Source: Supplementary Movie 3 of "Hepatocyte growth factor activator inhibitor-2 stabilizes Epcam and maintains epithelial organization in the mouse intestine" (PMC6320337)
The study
The authors made mice in which Spint2 can be deleted by a tamoxifen-activated Cre recombinase (Spint2 LoxP/LoxP CreERT2), and examined the intestine and three-dimensional crypt organoids grown in Matrigel from their small intestine. In culture, 4-hydroxytamoxifen (4-OHT, 1 µM) triggers the deletion; the vehicle, ethanol, does not.

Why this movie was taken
It is the vehicle-treated control for two time-lapse movies of 4-OHT-treated organoids. Organoids have the floxed Spint2 genotype but received vehicle only, so Spint2 should remain intact. Single panel, greyscale transmitted light (the paper's matching stills are phase-contrast); no fluorescent marker. Several organoids lie at different depths, so some are out of focus. The printed clock, apparently hours:minutes:seconds, runs from 22:00:00 to 44:15:00; it is presumably time since treatment, but this is not stated. Frame interval not given; no scale bar.

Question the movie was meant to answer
How do the shape and integrity of organoids given vehicle only behave over this period, for comparison with organoids given 4-OHT?

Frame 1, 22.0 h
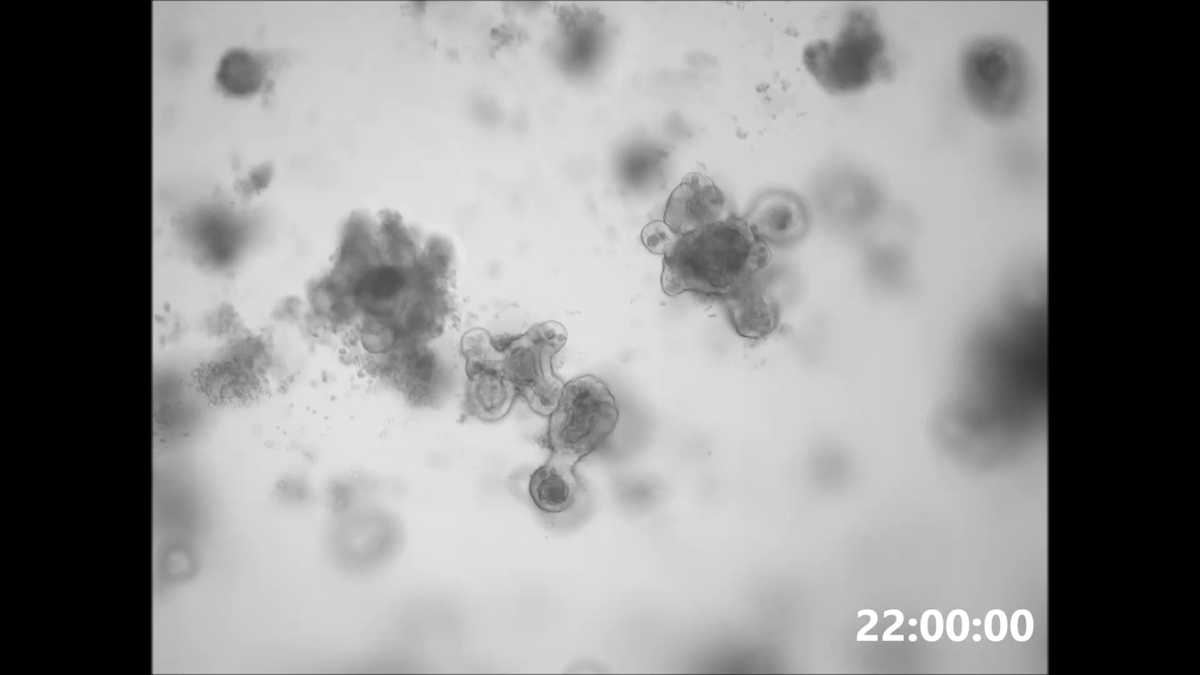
Each organoid is a closed sheet of small-intestinal epithelium, one cell thick, with its basal side against the Matrigel and its apical side facing a sealed lumen. In such cultures, buds act as crypts: stem cells and Paneth cells sit in them, and daughter cells move toward the villus-like central body, differentiate and are shed into the lumen. The sheet holds only while junctions and matrix adhesion survive this turnover. Hai-2, an inhibitor made by the epithelial cells, restrains membrane serine proteases such as matriptase, which in other work can cleave the adhesion protein EpCAM. Here Spint2 should remain intact, so the movie tests how well organoids keep their form with that brake in place.

At 22 h the focused organoids have a continuous epithelium and a crypt-like architecture: smooth, sharply bounded buds surround a central body or join it through narrow necks. The dark material in the central bodies is probably shed, dying cells held in the lumen; the dark clumps in several buds could be similar material or granule-rich cells. Not every structure is healthy, though. A large neighbour is already a ragged, dark mass surrounded by loose cells or fragments, so some breakdown predates filming and cannot be attributed to planned Spint2 deletion.

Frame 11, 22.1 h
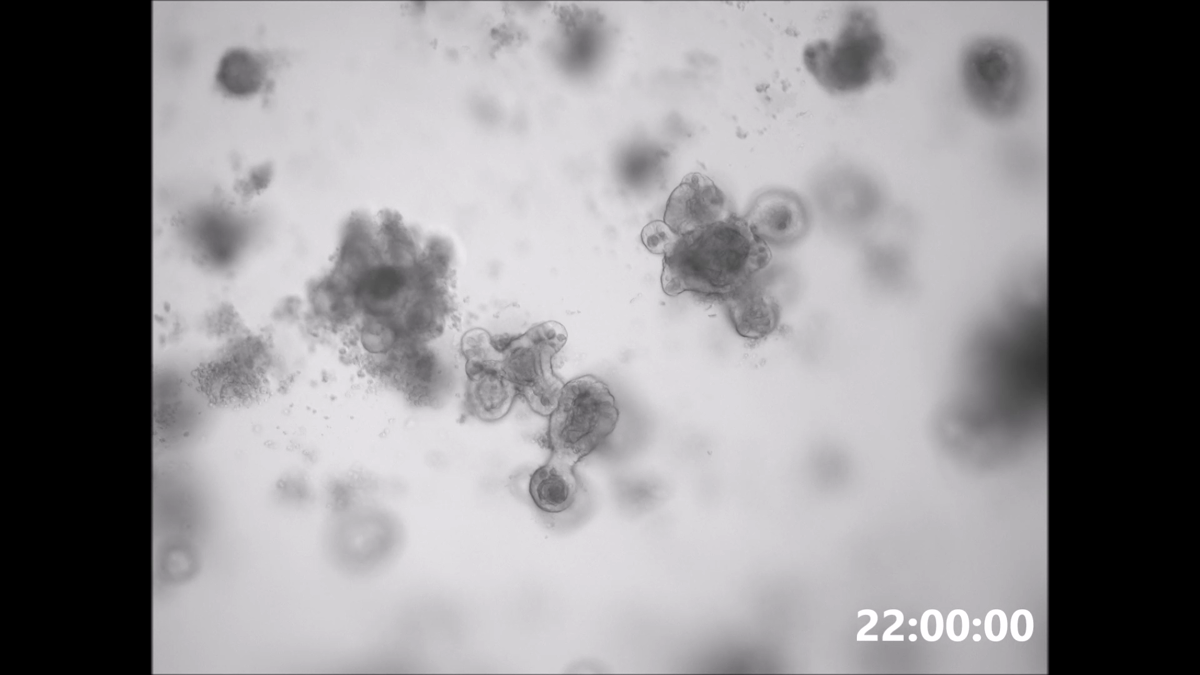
The organoids have not visibly changed, and this frame cannot yet count as evidence that they are stable. The printed clock still reads 22:00:00, so little or no culture time has passed, and the slight overall shift in tone comes from the recording rather than the tissue. The buds keep the same smooth outlines and narrow necks, the central bodies hold the same dark contents, and the ragged neighbour has the same loose fragments around it. Turnover of this epithelium, through division, movement out of the crypts and shedding, usually plays out over hours to days, so none would be expected to show here. The frame serves only as a repeat of the starting state against which later changes in these vehicle-treated organoids can be judged.

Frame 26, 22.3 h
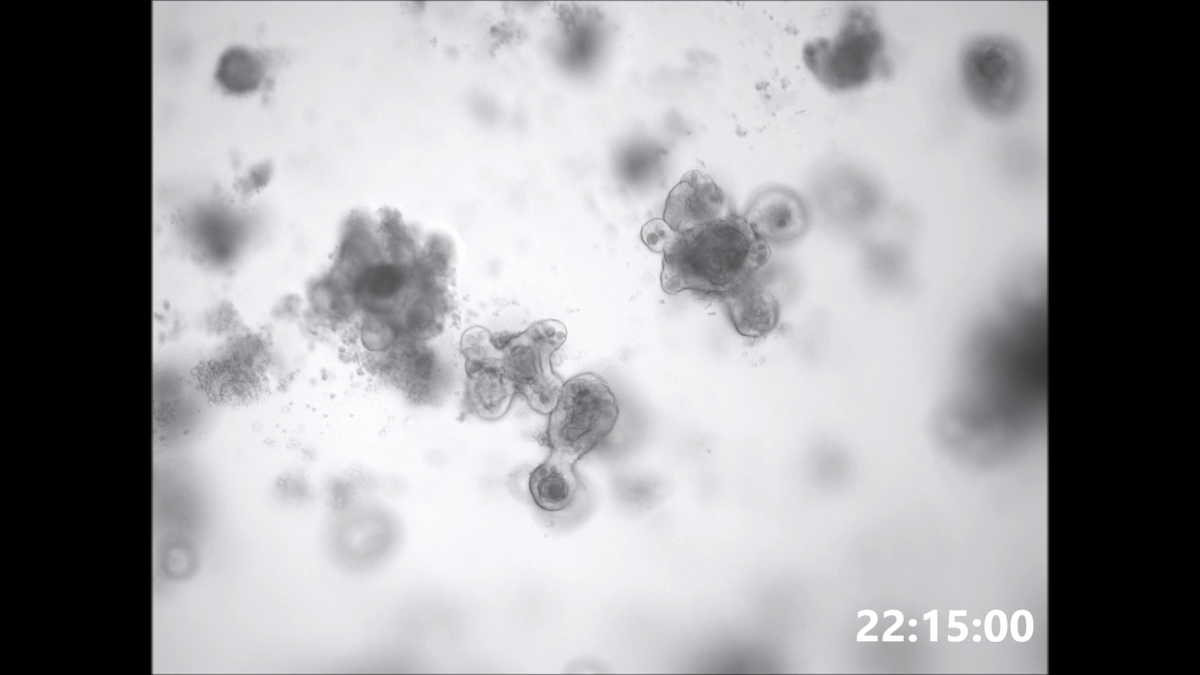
Over the first 15 minutes on the printed clock, the organoids held their form. The buds kept the same outlines and narrow necks, the central bodies kept their dark contents, and no new cells came loose around them. The brighter background is a change in illumination, so the paler look of the lumens does not mean that they swelled or cleared. This is too short a time to test Hai-2's role, but it does show that the sheets are not undergoing rapid collapse or rupture.

The ragged neighbour is also steady, its loose cells or fragments lying almost where they were, probably held by the Matrigel, so its breakdown is either finished or slow. It is less uniformly lost than I first implied: a smooth-walled, rounded bud persists at its margin beside the loose material. That bud probably keeps a sealed epithelium, which would mean that breakdown can be local within one organoid.

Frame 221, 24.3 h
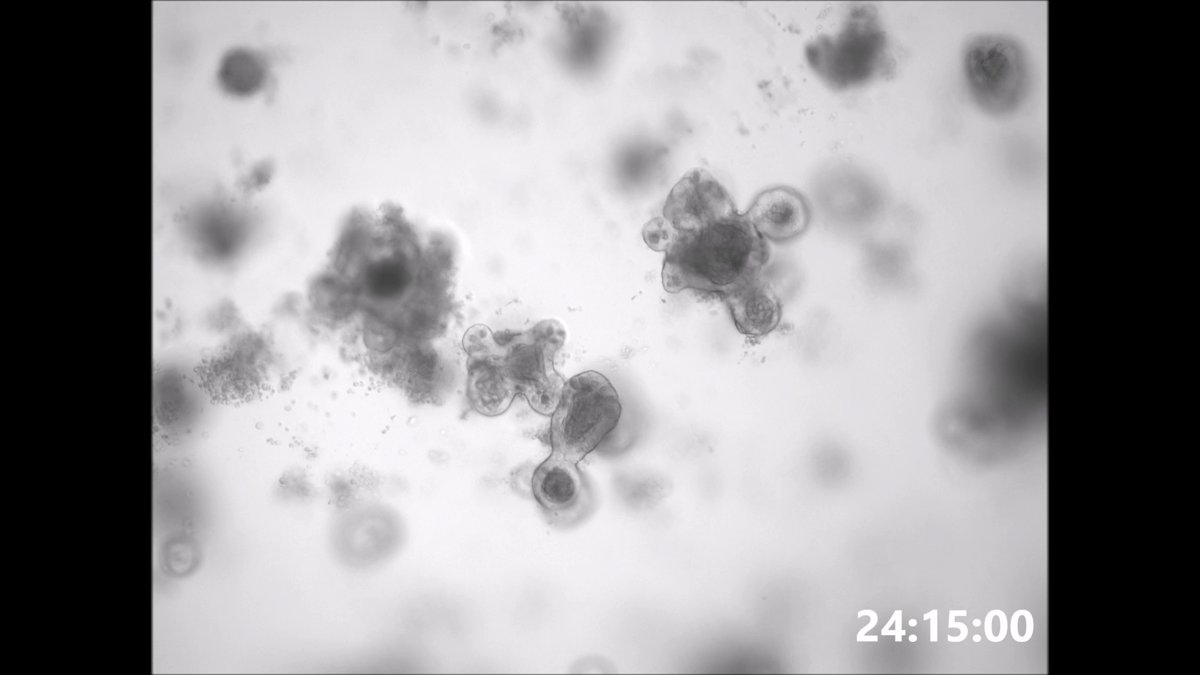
The vehicle-treated epithelium keeps its architecture through these two hours: crypt-like buds stay smooth-walled and joined by their narrow necks, and none visibly opens, detaches or releases its contents into the Matrigel. Junctions and matrix adhesion are therefore holding at the scale this movie can resolve. That is what intact Hai-2 would predict, but two hours without rupture is weak evidence for it.

Inside the elongated organoid, the folded pattern in the central lumen gradually gives way to a more even, dark fill, and its terminal bud's core also looks more uniform. Continued shedding of old cells into the closed lumen could do this. However, the focal plane has drifted, bringing one bud of the upper organoid into sharp view, so a new optical section may explain it equally well. The same caution applies to the darker core of the ragged neighbour, whose outline and surrounding fragments barely change, so its breakdown is still not visibly spreading.

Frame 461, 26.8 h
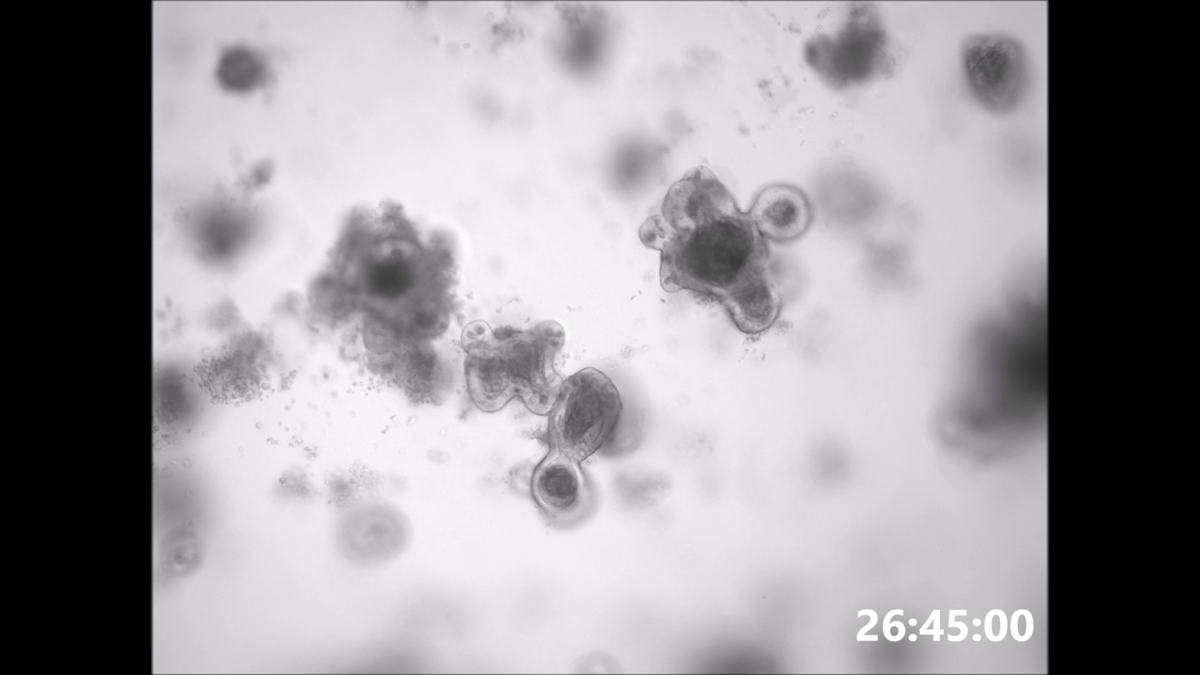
The vehicle-treated epithelium stays closed but is reshaping. In the four-lobed organoid, the notch beside its largest bud grows shallower, so bud and central body run together along a straighter wall; in the upper organoid, the lower bud also joins the body more broadly. Lumen pressure or shifting actomyosin tension could widen such necks, though slow tilting or focal drift could mimic part of this. No bud visibly spills its contents.

The ragged neighbour needs correcting: a smooth-walled cavity lies within or behind the loose material, so I overstated its breakdown. The wall becomes distinct around the dark core over about an hour, then appears smaller and less clear by 26.8 h. Probably a sealed lumen filled with fluid and then partly emptied or contracted, as enteroids can do through ion-driven water secretion, but movement through focus remains possible. The debris may therefore be shed cells around surviving epithelium.

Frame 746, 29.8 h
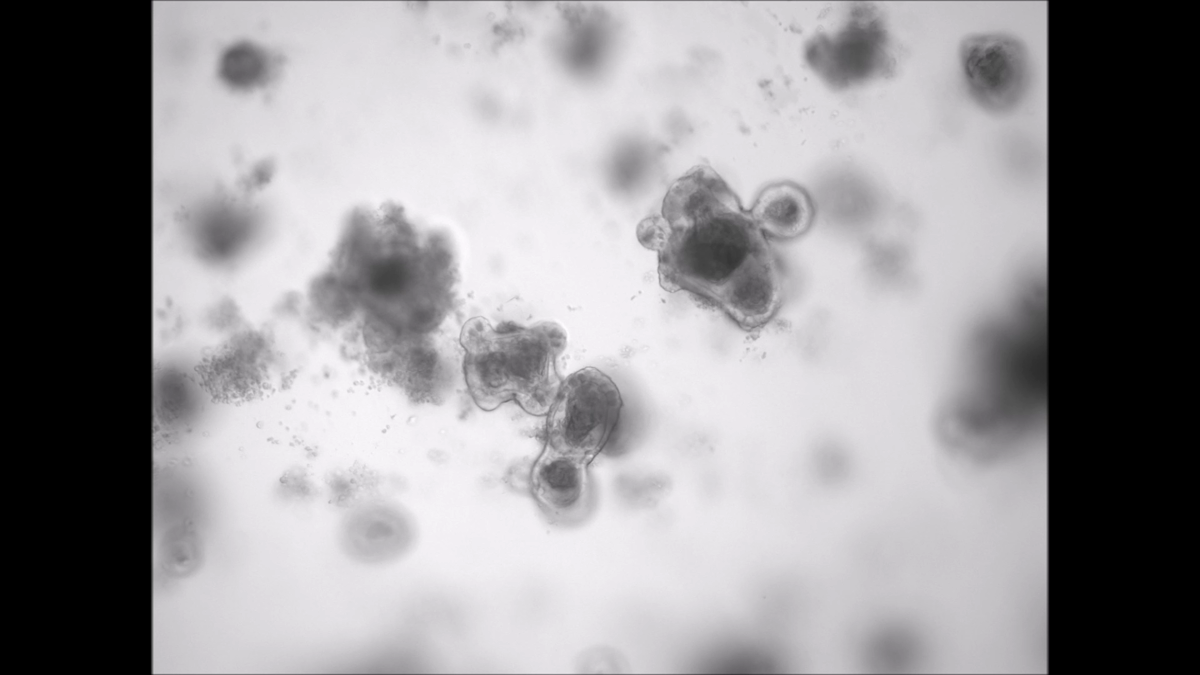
The vehicle-treated epithelium is opening the necks of some buds without visibly rupturing. In the elongated organoid, the neck becomes more than half as wide again over these three hours, and the terminal bud's dark core moves closer to the body, yet the distance from the body's far pole to the bud's tip hardly changes. The upper organoid's lower bud loses its waist, so bud and body now share a nearly straight wall, and its pale contents darken, probably as shed cells collect there. Nearby debris stays put, so this is real reshaping and not the drift I allowed for earlier.

All three focused organoids also grow in outline by a few per cent. Widening at the neck without shortening fits lumen fluid pushing on a neck whose actomyosin tension has relaxed better than a bud being hauled in, though no marker reports pressure or tension. Control is local: the upper organoid's round side bud keeps a narrow neck and its smallest bud stays distinct. Intact Hai-2 is therefore compatible with shape change; closure is the more useful comparison.

The wall around the ragged neighbour's dark core fades from view, through collapse or loss of focus, with no obvious new debris.

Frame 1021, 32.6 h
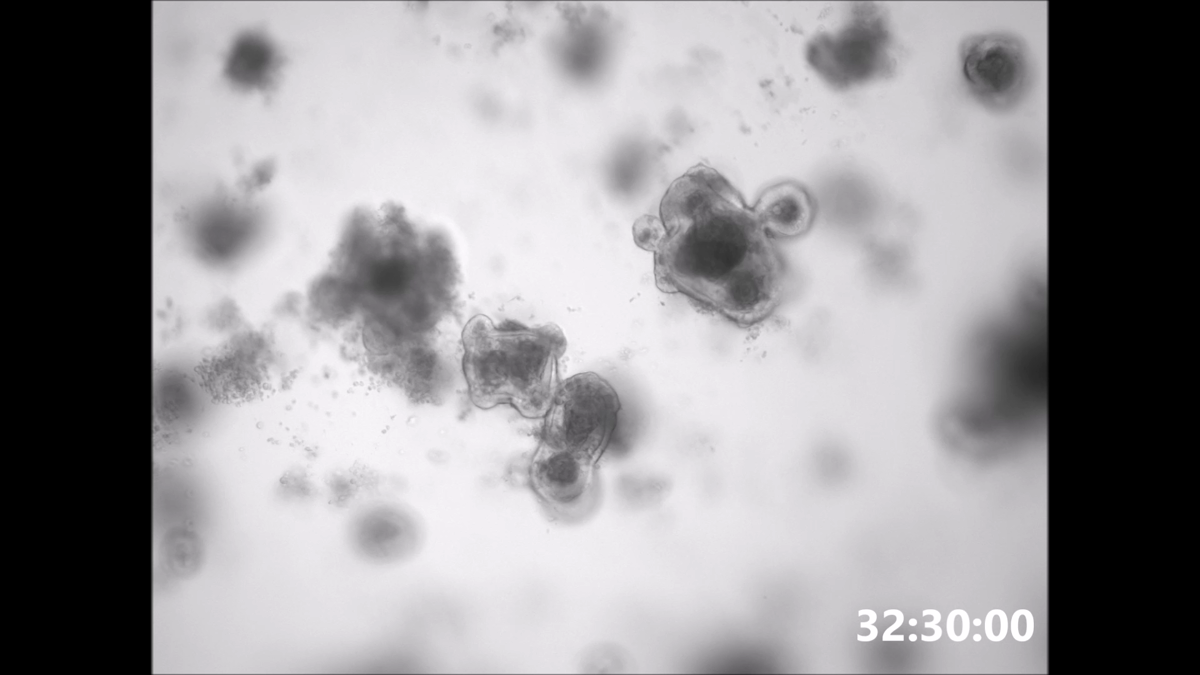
The vehicle-treated epithelium now draws in its extensions while staying closed. The elongated organoid begins to shorten, by about 7%, from both ends: the body's far pole and the bud's tip move toward each other, and the bud's dark core now lies almost against the body, across a short neck that is still widening. This opposed movement, with nearby debris in place, is hard to explain by sideways drift and fits tension along the wall, although tilting could add to it.

The upper organoid's lower end also becomes blunter and rounder as its flank widens, and its outline grows by about 4%, so lumen pressure probably contributes. Pressure may not be enough alone: in other mouse intestinal organoids, inflating the lumen opened bulged crypts but left mature budded ones closed, unless myosin was blocked as well (PMC11999871). A loss of crypt tension is therefore a reasonable guess for the buds that open here. The round side bud keeps its narrow neck, so the remodelling is still regional. The four-lobed organoid becomes slightly squarer.

No wall visibly breaks and no fresh cells clearly spill out, so rounding here is not disintegration. The ragged neighbour is essentially unchanged.

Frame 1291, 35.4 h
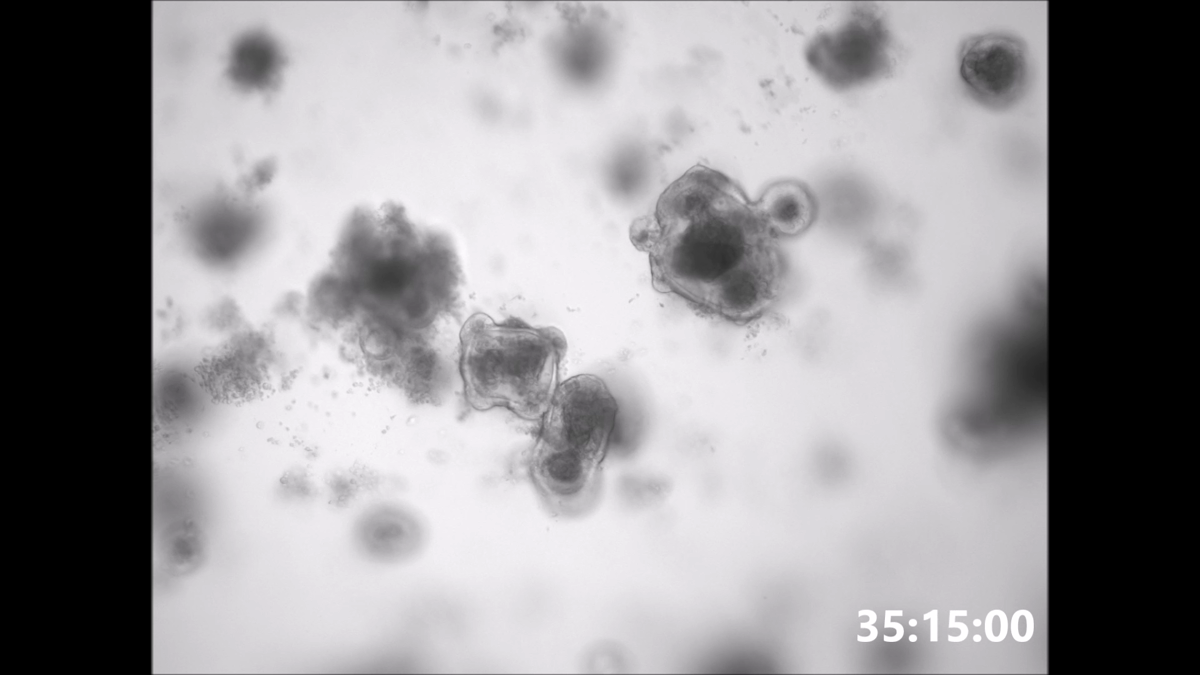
The vehicle-treated epithelium keeps compacting in one organoid and swells in another, without opening. In the elongated organoid the pole-to-tip length falls by roughly another 8%, the dark core follows, and the flank runs nearly straight past what remains of the neck. The four-lobed organoid keeps its corners but its outline grows by about 6 to 8%, and the wall between its upper lobes straightens, which fits fluid entering its lumen. The upper organoid's lower pole draws in while its sides bulge slightly, making it rounder; its side bud still keeps a narrow neck. The sheets are probably redistributing around fluid-filled lumens through wall tension and pressure, rather than leaking.

A few specks begin to show where the upper organoid's lower pole has withdrawn. They lie beside clumps present from the start, so they are probably older debris being uncovered, though a few shed cells cannot be excluded.

The smooth-walled pocket at the ragged neighbour's lower edge, visible since the first frame, now shows a bright rim and curved layers inside. The rim brightens and dims between successive images, so movement of its contents or of the pocket through focus is likely. This is separate from the cavity around the dark core, which has not returned.

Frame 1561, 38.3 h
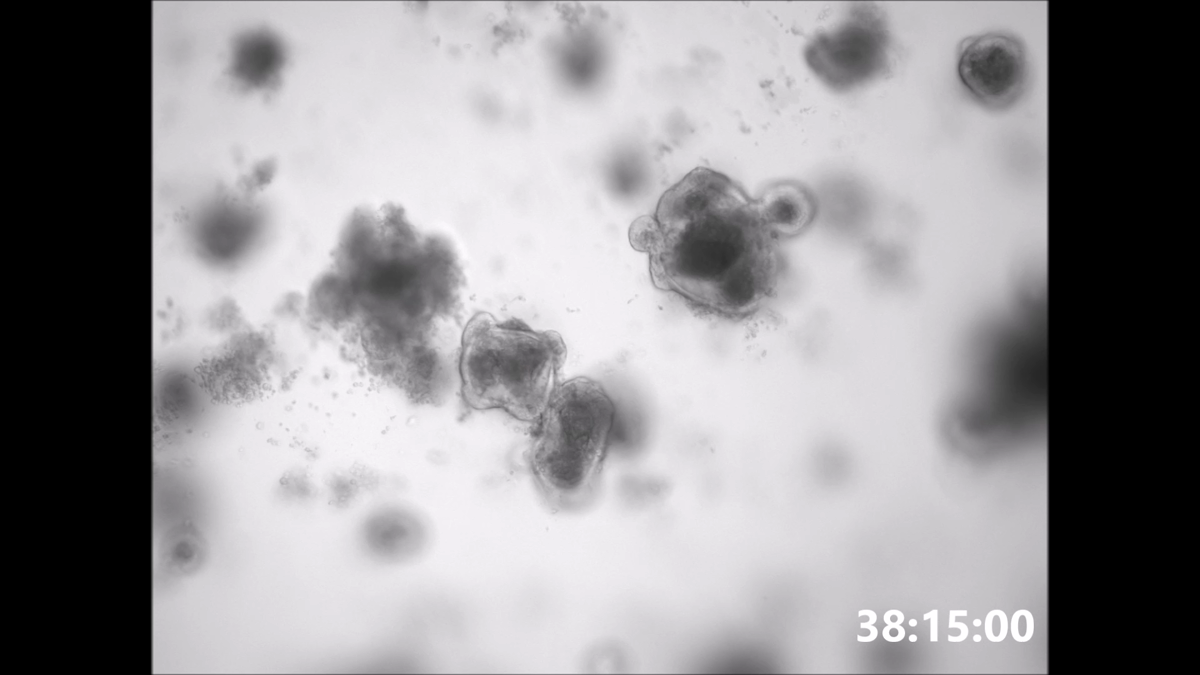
The elongated organoid's bud is being absorbed into its central body, so the crypt-like boundary is nearly gone while the epithelium stays closed. Its round, dark core gradually loses its edge and runs into the body's contents, leaving one compact oval. Probably the neck has opened wide enough for the two lumens and their shed cells to join, although overlap in depth could blur the division too. The upper organoid's lower pole draws in a little further, leaving a few more specks in view beside it, again probably uncovered debris.

Not all buds are retreating. The upper organoid's smallest bud becomes rounder and remains set off from the body, while the compact dark clump it has held since the start first sits at its centre and then breaks up into finer grains. If the clump is dying cells, it may be falling apart or draining into the main lumen; a shift in focus could add to the change.

The ragged neighbour's lower pocket loses its bright rim at about 36.5 h, but its smooth wall can still be traced, so the pocket has dimmed, not disappeared. That gives no good evidence for emptying. No clear rupture accompanies these changes.

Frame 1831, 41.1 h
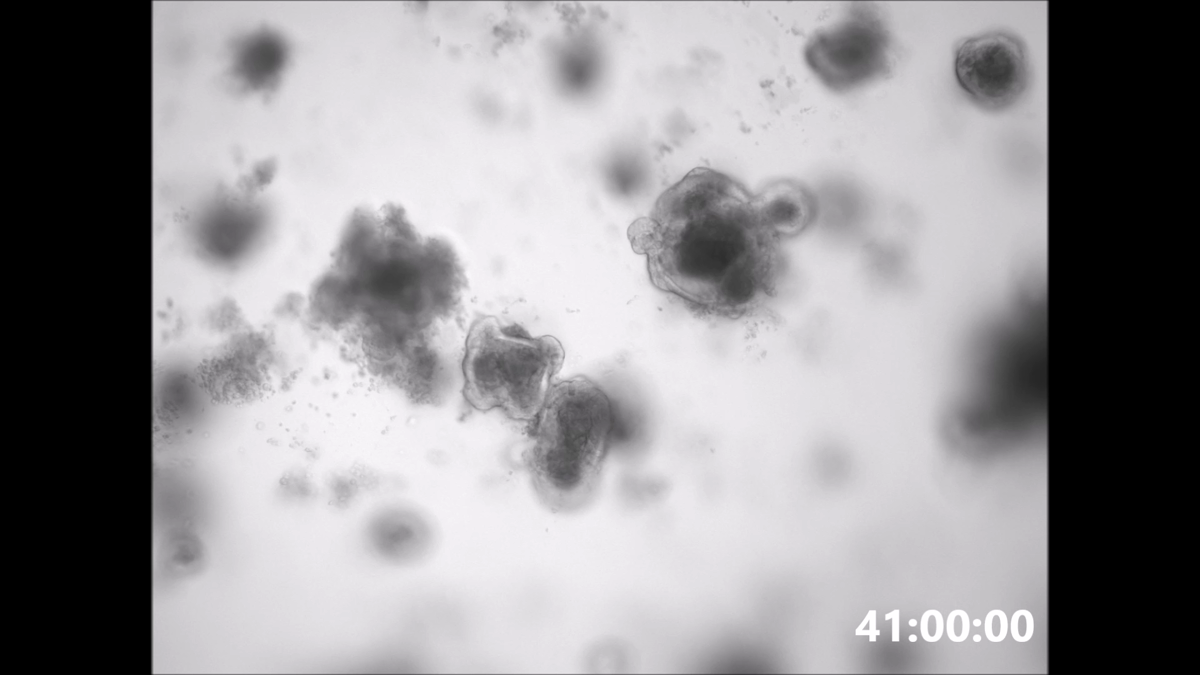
The vehicle-treated epithelium stays closed, but the four-lobed organoid now becomes more lobed instead of rounder. The wall between its two upper lobes gradually draws inward, exposing more of the dark material lying in that notch, and the opposite flank and lower edge also indent as the outline shrinks by roughly 5 to 10%. A modest loss of lumen fluid, or actomyosin tension in the wall between lobes, could sharpen folds this way. This looks different from the bud absorption in the elongated organoid, which stays a compact oval with little further change, so shape control remains specific to each organoid.

The upper organoid's smallest bud keeps about the same size, but the remains of its dark clump disappear, its contents become evenly grainy, and a small kink forms in its wall. The clump has probably broken up or passed into the main lumen, though a changed focal plane could add to the grainy look. No contents visibly escape into the Matrigel, and the ragged neighbour is essentially unchanged.

